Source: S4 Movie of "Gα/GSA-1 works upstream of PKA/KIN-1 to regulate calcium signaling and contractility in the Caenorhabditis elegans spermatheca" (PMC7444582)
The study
The authors deplete signalling proteins by RNAi in adult hermaphrodites and film ovulations in the spermatheca, a contractile tube with a distal neck (where the oocyte enters), a central bag and a spermatheca-uterine (sp-ut) valve leading to the uterus.

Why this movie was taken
It is the example for kin-2(RNAi). KIN-2 is the regulatory subunit of protein kinase A and holds the catalytic subunit inactive, so depleting it should raise kinase activity. The animal is otherwise wild type, immobilised with beads on agarose. Spermathecal cells express the calcium sensor GCaMP3 (brighter when calcium rises), in wide-field fluorescence shown in false colour, apparently dark blue (low) through purple to red (higher). Single panel. Acquired at 1 frame per second; the printed clock runs 0 to 1828 s, and the file appears to hold a new image about every 4 s. Scale bar 10 µm. Recording starts before oocyte entry. Orientation is unsure: the caption has the oocyte entering from the right, but the methods put the sp-ut valve on the right.

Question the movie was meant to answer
How do spermathecal calcium and shape behave over time during an ovulation when KIN-2 is depleted, and what happens to the oocyte?

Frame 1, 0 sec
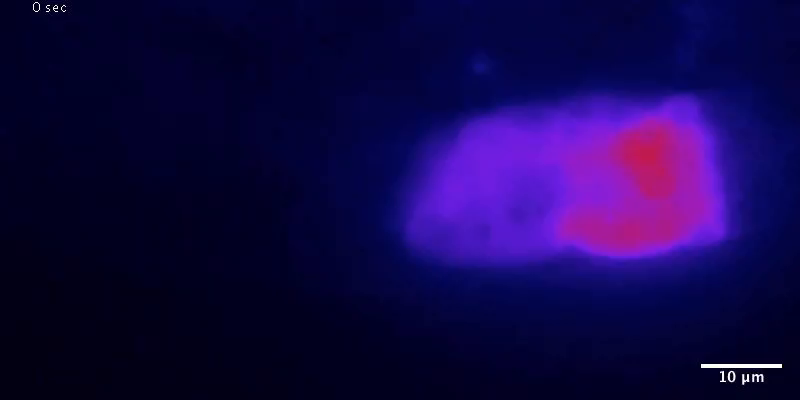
The spermatheca is a tube of contractile myoepithelial cells that stores sperm, receives each oocyte, houses fertilisation and then pushes the embryo into the uterus. In wild type, as known from other work, the oocyte enters through the distal neck and stretches the bag. PLC-1 then makes IP3, which releases calcium from the ER through ITR-1. The valve gives an early calcium pulse, and the bag then produces travelling transients. Calcium activates myosin light chain kinase while Rho/ROCK signalling sustains myosin activity, so the actomyosin bundles tighten the neck and bag as the valve opens. Depleting KIN-2 should free the PKA catalytic subunit, so the experiment asks whether excess kinase activity disturbs the timing or coordination of these signals, and whether the embryo still gets out.

The spermatheca is now empty and unstretched: its GCaMP-expressing wall is gathered into a compact body about 40 µm long and 20 µm wide, with no oocyte-sized dark interior. One half is brighter than the other, which may reflect higher resting calcium. Folded, overlapping cells or uneven sensor expression would look the same in wide-field, so a single frame cannot establish a transient. The bright half cannot yet be assigned to neck or valve.

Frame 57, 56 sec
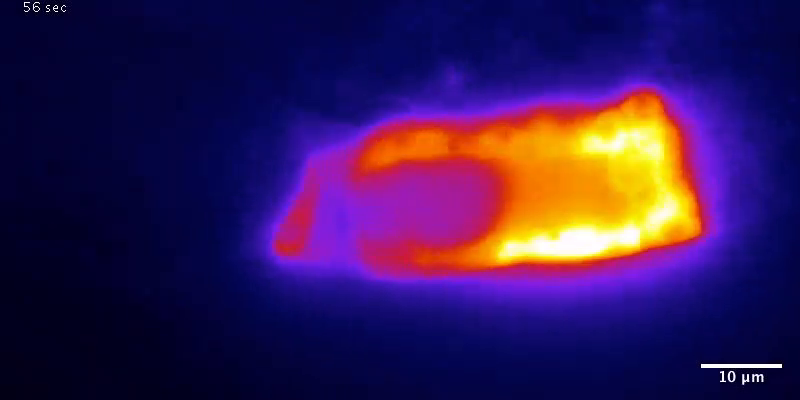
The oocyte is probably starting to enter, and the wall answers with a strong calcium transient that begins at the entering edge. For the first 40 s, calcium stays low while a dim, non-expressing space opens within the dimmer half and that end creeps outward. At 44 s the outermost cells of this end fire alone. By 48 s the cells around the space are high, by 52 s the rise reaches the opposite half, and by 56 s peak GCaMP signal lies there while the first cells have partly dimmed and their outer rim is rising again. The rise therefore travels the length of the tube in about 12 s. Regenerative IP3-receptor release relayed through gap junctions would fit, though stretch-thinning could exaggerate the dimming behind the wave.

The tube has lengthened from about 40 to 55 µm, mostly at the end that fired first, and the space now has a rounded front facing the brightest half. This favours entry from the initially dim end, in line with the methods, but does not settle it. The other half's unchanging early brightness was baseline, not a transient. One animal cannot yet attribute this timing to excess PKA activity.

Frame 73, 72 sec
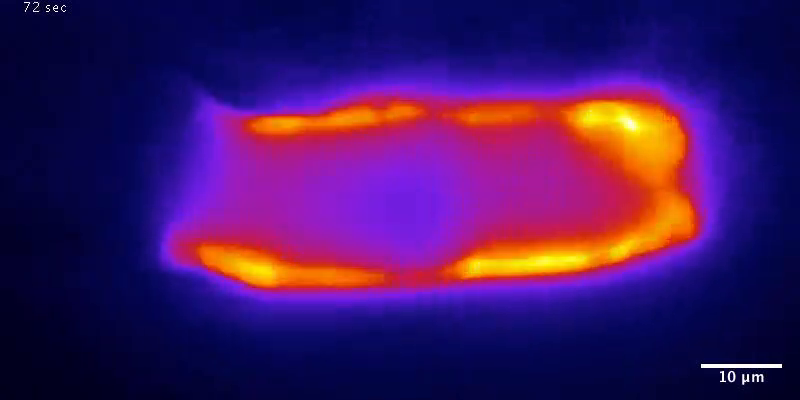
The oocyte is probably being drawn further in, and the bag fires repeated calcium pulses as it stretches. The entry half brightens again at 60 s, putting nearly the whole tube high together. It is low by 68 s while the far half stays high, then rises once more by 72 s as the far half falls. Oscillating IP3-receptor release and ER refilling could produce this cycle of about 12 s, with the two halves only loosely synchronised. Thinning of the wall over the oocyte dims the centre, but cannot explain rebrightening while the tube still lengthens. The earlier single travelling rise is therefore better read as the start of a pulse train.

The tube has grown steadily from about 54 to 67 µm, all at the entry end, which remains broad and unconstricted. The far end stays put, its bright cells converging on what is probably a closed valve. In wild type the bag is typically quieter during entry, so excess PKA activity may be promoting these early pulses.

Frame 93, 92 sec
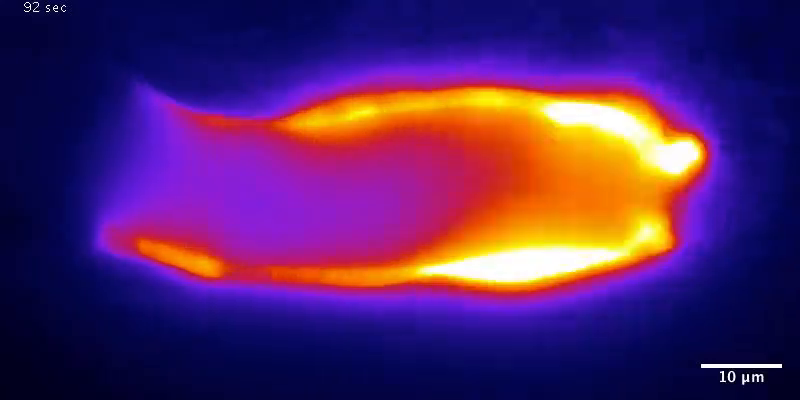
The bag keeps firing calcium waves that start near the entry end and run toward the presumed valve. The entry half is raised at 72 s, the middle at 76 s, and the far half peaks at 80 s while the entry half dims. Nearly the whole wall is low at 84 s, then the entry half leads again at 88 s and the far half flares by 92 s. This repeated 4–8 s lag corrects my "loosely synchronised": the halves seem coupled in a directional relay, probably IP3-receptor release passed through gap junctions. The far-half peaks are 12 s apart, and the collapse between them implies rapid clearance or ER reuptake.

Meanwhile the tube lengthens from about 66 to 75 µm, again mainly at the flared, open entry end, so the oocyte is probably still entering and the waves are not yet producing net expulsion. After the 80 s peak the far end puckers into a small knob, perhaps valve-adjacent cells contracting or being pushed outward. No oocyte-sized dark region has passed through it.

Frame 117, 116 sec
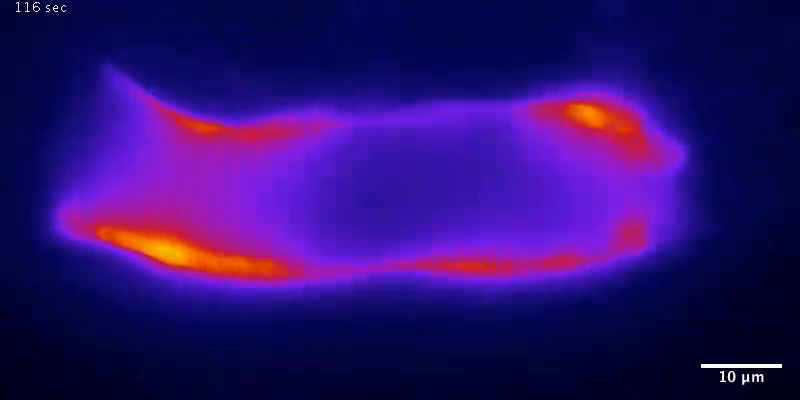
The bag completes one more full calcium wave while it goes on lengthening over the incoming oocyte. The 92 s far-half pulse decays to a trough by 100 s, the entry half leads again at 104 s, the far half peaks at 108 s, and most of the wall is low by 116 s. The peaks are now about 16 s apart rather than 12 s, close to the sampling limit, but could mean slower ER refilling. The repeated direction supports the relay, with pacemaking near the entry side.

These pulses still do not close the neck: the entry end stays flared and advances about 5 µm, perhaps because wall tension is too weak or is opposed by the oocyte and the sheath pulling over it. One flank there stays bright throughout, suggesting sustained calcium or folded cells. The far end withdraws about 3 µm and its knob largely flattens around the 108 s peak, so the knob was not the start of expulsion. The dimmer centre at 116 s probably combines low calcium with a thinner wall over the oocyte.

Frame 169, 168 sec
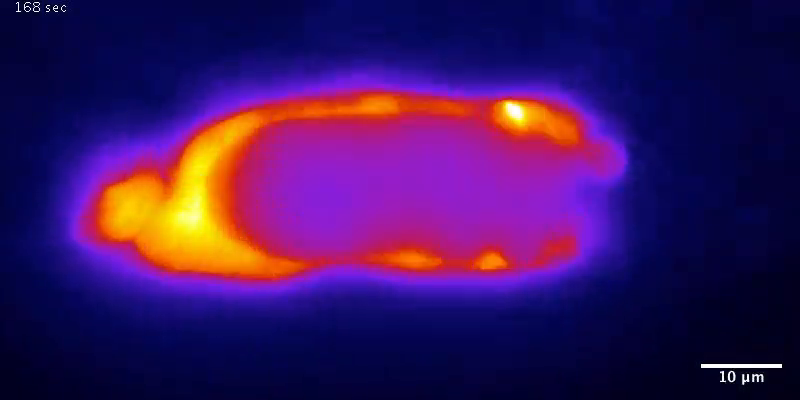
The neck closes behind the oocyte, trapping it in the bag. The entry end is still flared at 132 s, then its flanks converge by 144 s and gather into a compact plug by 152 s. The dim interior now has a rounded rear boundary, which strongly supports this end as the distal neck and the other as the valve side. Neck signal stays high at 160 s while the bag goes dark, suggesting sustained calcium driving myosin there, although bunched cells would also look brighter.

The bag's waves continue toward the valve side. The neck side leads at 144 s, the far bag peaks at 148–152 s, and the previous peak was at 128–132 s, a period of roughly 20 s. The next wave rises first in the inner neck at 164 s and reaches the bag at 168 s. Slower cycling may reflect ER refilling or full stretch. Peaks are too bright on the display to compare in strength.

The tissue shortens from about 79 to 69 µm, mostly during closure, as both ends draw inward. The valve-side wall itself slides toward the neck, so the far end is already pulling back over the oocyte. Its knob reforms and persists, but its identity is unclear, and no oocyte-sized region has exited.

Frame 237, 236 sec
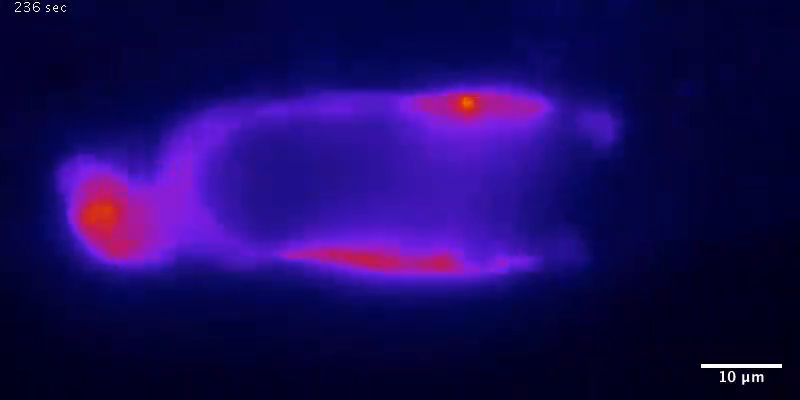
The valve side is probably opening around the trapped oocyte while the bag pulses strongly and its wall slides back toward the closed neck. The wall edges retreat about 4 µm, and a bright point within the wall moves about 7 µm toward the neck. The knob stays behind, separate from the wall by 212 s, and a second, smaller piece is loosening from the opposite edge by 236 s. In the study's control movie the valve breaks away from the bag edge as similar paired bodies when it opens for exit, so these are probably parts of the valve ring seen in section. There, this comes about 200 s after neck closure; here it comes within about a minute, so the valve may be opening early. Wall sliding over a stationary oocyte would amount to slow, partial exit.

The bag cells peak at 172, 200 and 224–228 s, a steady period of about 28 s, with deep troughs between. The inner neck and neck-side bag lead the far bag by up to 4 s, so the directional relay continues, probably as coupled IP3-receptor release. The outer neck dims after 172 s, then rises again with the bag at 224 s, so it pulses too rather than merely staying bunched.

The knob flares at 212 s after the bag has dimmed, perhaps a delayed relay into valve cells.

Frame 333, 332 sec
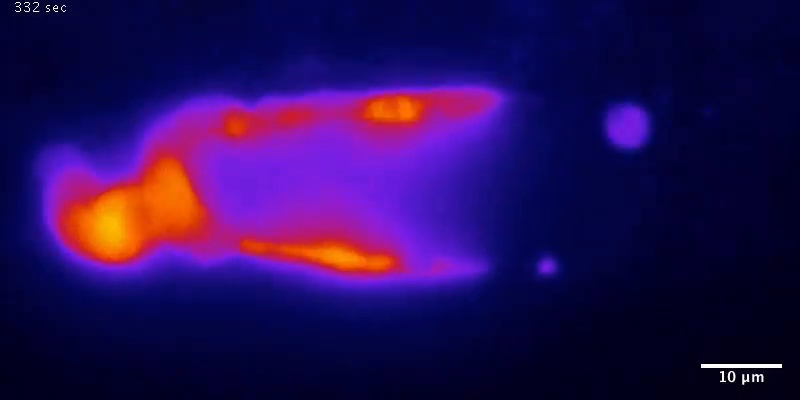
The spermatheca is probably expelling its contents partway: the bag wall keeps sliding back toward the neck while the valve side stays wide open. Both valve-side wall edges retreat a further 6 µm and flare apart, whereas the wall beside the neck thickens and the bag narrows there. That taper fits actomyosin pushing from behind, with the unlabelled oocyte or embryo bulging forward, though its front is not visible. The control movie passes through the same open, flared shape just before its bag collapses.

The bag peaks at 256, 284–288 and 312–316 s, with troughs at 268 and 300 s. The period is therefore still about 28 s, slower than during entry but regular, and each pulse could add to lasting shortening. The neck shares these pulses and outshines most of the bag in the troughs; this should help prevent backflow.

Two rounded bodies now flank the opening, clear of the wall. The larger is the former knob, left behind as the wall withdrew, and it moves about 3 µm outward after 300 s. The smaller came from the opposite wall edge. Both are probably parts of the parted valve, although a section through the tissue cannot prove it.

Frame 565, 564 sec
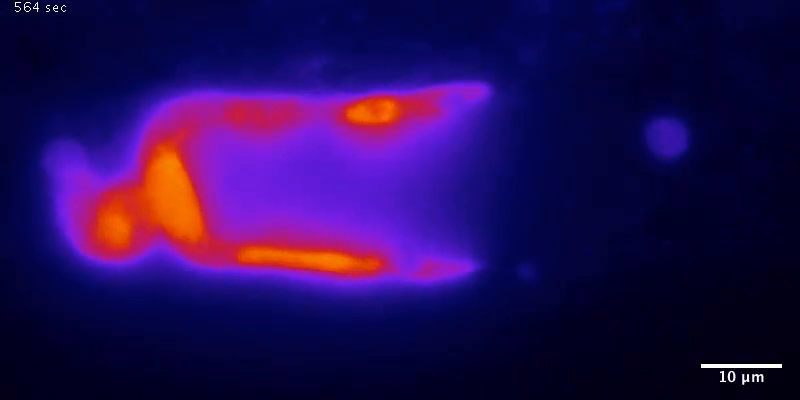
The spermatheca stalls: the wall's retreat ends, and nearly four minutes after the push it has neither emptied nor collapsed. The valve-side edges draw back about 3–4 µm more by 408–448 s, then regain roughly half or more of that by 524 s, and the bag beside the neck broadens and squares off. The actomyosin probably produced a push that was not sustained. The edges stay apart with the valve pieces beyond them, so a partly protruding embryo probably holds the opening. In the control movie the bag collapses within about 90 s of valve opening.

The regular calcium train also ends. The last bag-wide pulse peaks at 344 s and decays to a trough by 428–448 s; one pulse follows at 460 s, and from about 490 s the bag holds a raised, rippling level with one flank strongest. The neck keeps its own faster rhythm, roughly every 16–20 s, with a low spell around 412–440 s. Weaker coupling between neck and bag could blunt coordinated force.

The larger body, the former knob, fires separately near 336, 448 and 512 s and drifts in and out of focus; the smaller follows the wall edge until it fades from view.

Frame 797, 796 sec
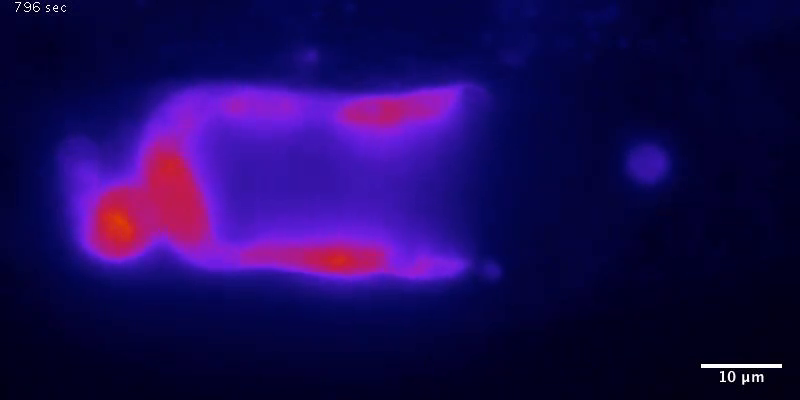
The spermatheca remains stalled, holding its shape while the bag's long calcium elevation ends and the neck goes on pulsing. The bag keeps its square outline, its valve-side edges retreat only about 1–2 µm, and the neck plug stays shut, becoming slightly more compact at its outer end. Actomyosin is probably carrying enough tension to keep the neck closed and grip the contents, but not enough to shorten the bag and drive them out.

The bag is raised until about 670 s, broken by a brief dip near 596 s, and is low by 710 s, with only small rises after that, for instance near 740 s. The neck does not follow it down: inner and outer neck rise and fall about every 20–24 s throughout, with inner-neck peaks near 720, 752 and 772 s separated by deep troughs. Bleaching alone cannot explain the bag's earlier dimming, since the neck still pulses strongly. The two regions therefore seem only partly coupled, perhaps because the bag makes less IP3 or receives the neck's pulses poorly.

The larger separate body is steadily dim, so whatever drives the neck does not reach it.

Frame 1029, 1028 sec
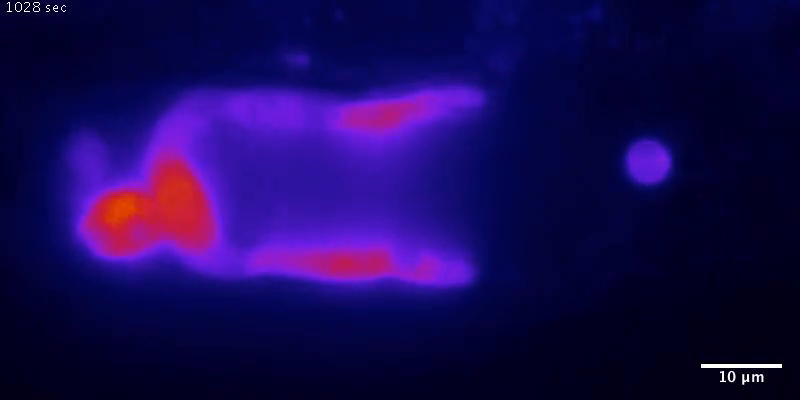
The spermatheca is still trapped in a non-productive state: its wall cells keep cycling calcium, but the bag does not shorten and empty. The bag flanks are low at 872 s, then fire one brief pulse together at 920–928 s, reach a deep trough by 952 s and recover modestly by 988 s. An earlier short pulse came at about 848 s. The bag has therefore not gone silent; it fires isolated, brief pulses, over a minute apart, in place of its former train.

The neck runs at its own pace. Its outer part peaks about every 20 s, including during the bag's trough, and the inner part is less regular and nearly flat from 928 to about 990 s before its pulses return. Each low in the neck lasts only seconds. The neck stays shut throughout, which fits myosin tension held between pulses, perhaps by Rho signalling, but no long calcium-free spell tests this.

The valve-side edges draw in about 1 µm by 872–912 s and return, so there is no net expulsion. The larger separate body rises alone at about 1020 s, out of step with the bag. The smaller body separates from the wall by several µm at 872 s and is lost from view by 952 s.

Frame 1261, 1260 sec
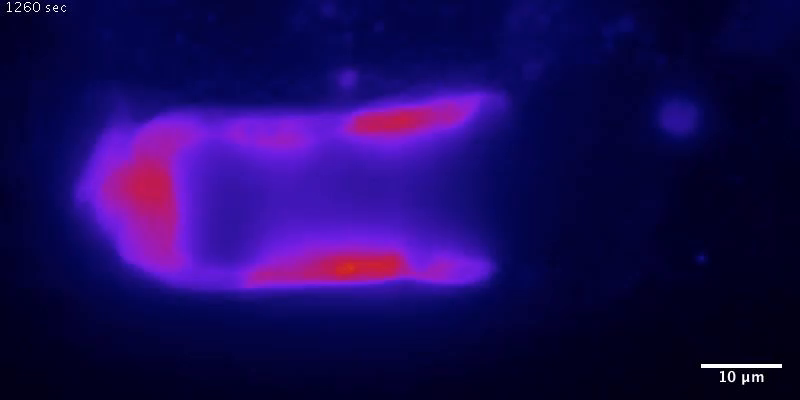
The neck changes state: its strong calcium pulsing stops, and later its plug is remodelled, probably starting to yield toward the oocyte side. The last strong bag pulse is at 1044 s and the last strong outer-neck pulse at 1068 s. Both then fall, with a bag and inner-neck trough near 1144 s while the outer neck stays somewhat higher. The neck's two lobes stay compact through 1204 s. Between about 1208 and 1220 s, as inner-neck calcium rises, the waist between them fills out, and by 1260 s they form a broad, tapered cap. The bag interior extends about 4 µm into the former neck while the outer tip barely moves. No opening is visible, so neck cells could instead be shortening or folding together.

The bag flanks recover from 1184 s and pulse strongly at 1240–1252 s. Bag force building against weakened neck tension would fit, and might push trapped material backward. The valve-side edges draw in by up to 3 µm, then finish about 2 µm further out than at the start, so the bag lengthens without emptying.

The separate valve-side body fires its own pulses near 1096, 1140 and 1208 s, two of them while the bag is low, so it is not driven by the bag.

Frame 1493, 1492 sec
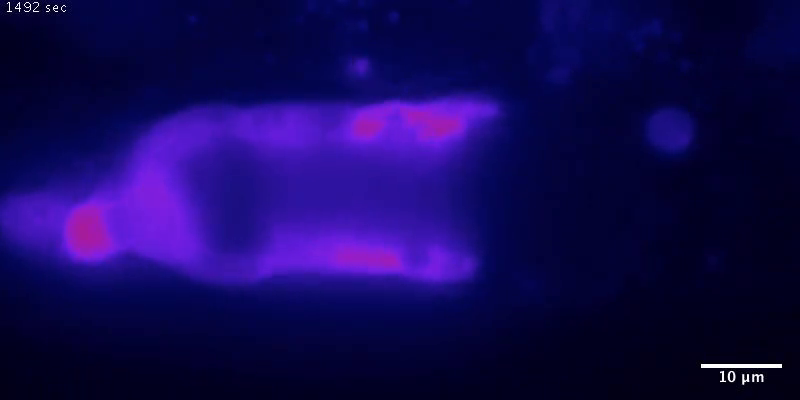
The neck is probably being drawn out toward the gonad rather than opening, while the bag stays full. Its broad cap holds until about 1388 s. From about 1400 s a small bulb forms at its outer end, and by 1452–1492 s a waist joins this to the bag and a dim extension reaches at least 8 µm beyond the old tip, where it leaves the view. Because these parts carry GCaMP, they are more likely stretched or rearranged neck cells than escaping oocyte. Gonadal sheath contraction could be pulling them, or bag pressure could be forcing a little material backward. No oocyte-sized region passes, so my 1260 s suggestion of a yielding neck is unproven.

Calcium gives one more modest pulse in the bag flanks at about 1284 s, falls by 1336 s and recovers only weakly near the valve side by 1492 s. The inner neck dims late, after 1416 s, as the bulb brightens, so outer neck cells may have a local transient or be bunching tightly.

The strongest calcium activity is now in the separate valve-side body, which rises near 1276 s and far outshines the bag at 1340 and 1372–1384 s without moving the wall. The valve-side edges draw in only about 1–2 µm, so expulsion has not resumed.

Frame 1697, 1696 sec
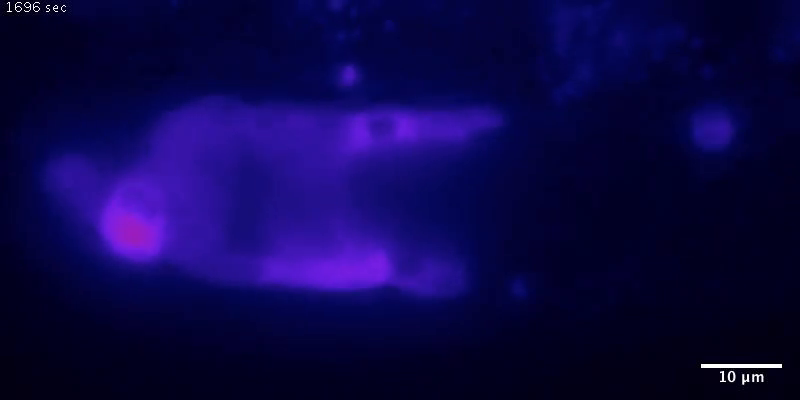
The neck is probably recoiling rather than letting the oocyte back out. From 1528 s its bright outer bulb and dim extension move about 5 µm toward the bag, and the waist shortens until the bulb abuts the bag by 1696 s. A dark round spot beside or within the bulb could be a GCaMP-excluded nucleus, supporting stretched neck cells. This favours a temporary pull from the gonad side, probably by the sheath, over backward escape, which my 1260 s note entertained.

Calcium dips in the bag flanks at 1560 s, partly recovers at 1584–1592 s, then falls. The inner neck fades after 1592 s while the bulb stays high apart from a short dip near 1616 s, so the outer neck keeps its own calcium rise or is tightly bunched. The separate valve-side body fires twice, at 1584–1592 s and 1624–1656 s. Only the first coincides with the flanks' small recovery, so coupling between them is doubtful.

Between about 1648 and 1696 s, the wall signal over the valve-side contents retreats about 5 µm although the edges barely move. The wall there may be sliding back or losing calcium, or focus has shifted; the fixed edges argue against renewed expulsion.

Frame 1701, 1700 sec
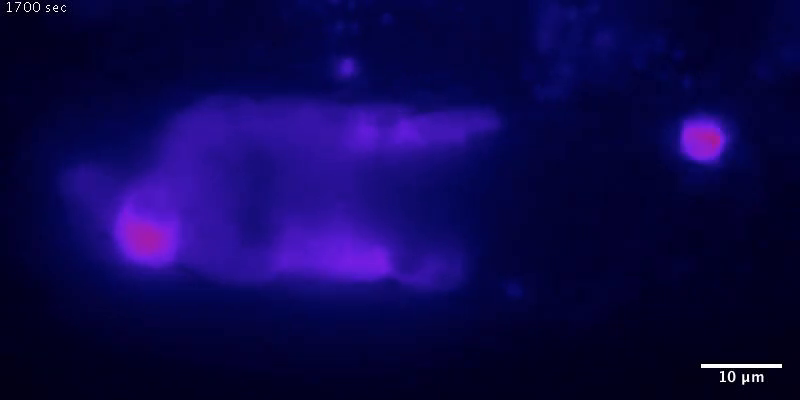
The separate body beyond the valve-side opening fires another steep calcium rise, while the spermatheca stays stalled. It goes from dim to as bright as the neck bulb within 4 s. Its diameter stays near 5 µm, so it is unlikely to have simply come into focus. The bag flanks do not rise with it and the valve-side edges stay within about 1 µm, so this body is probably not coupled to the bag's relay and its pulse drives no expulsion. It is the former knob that was left behind when the wall withdrew, so it is more likely part of the valve than an unrelated uterine cell, though no marker confirms this.

The neck bulb and its faint outer extension lie about 2 µm nearer the bag than 4 s earlier, with calcium in the bulb still high. The separate body shifts about 1–2 µm the opposite way. The bulb had moved about 1 µm outward just before, so much of this is probably a rebound of the whole tissue moving, perhaps from body-wall muscle. This weakens the case for recoil at 1696 s being purely elastic. The wall's inner boundary over the contents persists, but sharp detail is lost in one flank, so focus remains a possible cause.

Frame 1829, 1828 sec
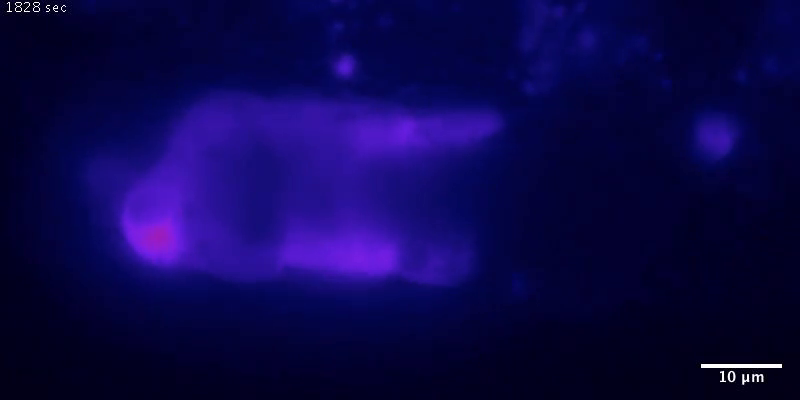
The spermatheca ends the recording still distended, with no completed expulsion about 28 minutes after the neck closed; in the study's control movie the bag empties about five minutes after neck closure. The bag keeps its width, and its valve-side edges finish within about 1 µm of their start. The embryo is unlabelled, but the gaping valve side, with the wall drawn back from the valve pieces, makes an embryo stuck partway through more likely than one fully retained.

The neck bulb is probably cycling calcium: it dims around 1736 s, recovers to high levels by 1784–1800 s, falls by 1808 s and partly recovers by 1828 s at nearly constant size, so bunching alone cannot explain its brightness. The bag flanks change only modestly. The separate body dims by 1724 s, makes a small rise near 1740 s as the bulb is low, and rises again by 1828 s, out of step with the bulb.

The bag edge and separate body shift back and forth together by about 1–2 µm, so whole-animal movement explains these shifts. The fading neck extension withdraws slightly further.

Depleting KIN-2 thus accompanies persistent but poorly coordinated calcium and incomplete exit, probably because excess PKA activity uncouples calcium from sustained contraction, though one animal cannot prove this.

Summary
The spermatheca is a contractile tube in which ER calcium release and Rho signalling normally activate actomyosin to hold the oocyte and then expel the embryo. Here it starts compact and mostly quiet (0 s). As the oocyte probably enters, from 44 s, the outermost neck cells fire first and repeated waves run from neck to valve, 12–20 s apart, while the tube stretches from about 40 to 79 µm. The neck closes by about 152 s. Strong bag pulses follow every 28 s until 344 s. Meanwhile the valve-side wall slides back toward the neck, about 24 µm in all between 116 and 564 s and mostly before 340 s, leaving two valve-like bodies behind. The same shape appears at valve opening in the study's control movie, so the valve probably opened and the embryo partly emerged. The push then stalls. The bag's calcium becomes prolonged, then sparse, while the neck pulses about every 20 s until 1068 s. The neck rearranges from about 1208 s and a bulb forms from 1400 s. The bag remains distended at 1828 s.

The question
Partly answered. With KIN-2 depleted, spermathecal calcium is repeatedly active, so the failure is not an absence of calcium release. In the control movie the bag is quiet during entry and the valve gives an isolated pulse; here the bag itself fires from the start and no valve-only pulse is seen. The control valve opens about 200 s after neck closure and the bag collapses within about 90 s; here the valve side parts sooner but the bag never collapses. Published work reports continuous pulses when PKA is activated this way (PMC9692727), and exit fails in some animals when the upstream activator is overactive (PMC12645292). The 116, 236, 564 and 1828 s frames show this best. The embryo is unlabelled, so its position and fertilisation are unseen, and dimming by 1828 s may include bleaching. One animal cannot show that excess PKA activity caused the failure.

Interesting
1. The bag's pulse interval lengthens from about 12 s at entry to 28 s after neck closure, then holds steady for seven peaks. Stretch may reset the oscillator, or ER refilling may slow. Fairly sure, within 4 s sampling. Test with full-rate imaging, an ER calcium sensor and more control animals.

2. After 344 s the neck and bag part company: the neck pulses about every 16–24 s to 1068 s while the bag goes from a long elevation to isolated pulses at about 848, 924 and 1044 s. Gap-junction coupling may weaken. Fairly sure of the mismatch, unsure of the cause. Test with innexin depletion and two-colour calcium and myosin imaging.

3. The larger round body, about 5 µm, is the former valve-side knob. It fires apart from the bag, near 336 and 512 s, repeatedly from 1020 to 1208 s, most strongly at 1340 and 1372–1384 s, and again from 1584 to 1712 s. It is probably part of the parted valve, so valve and bag may have lost coordination. Its identity is unproven. Test with valve and membrane markers, plus DIC to locate the embryo.

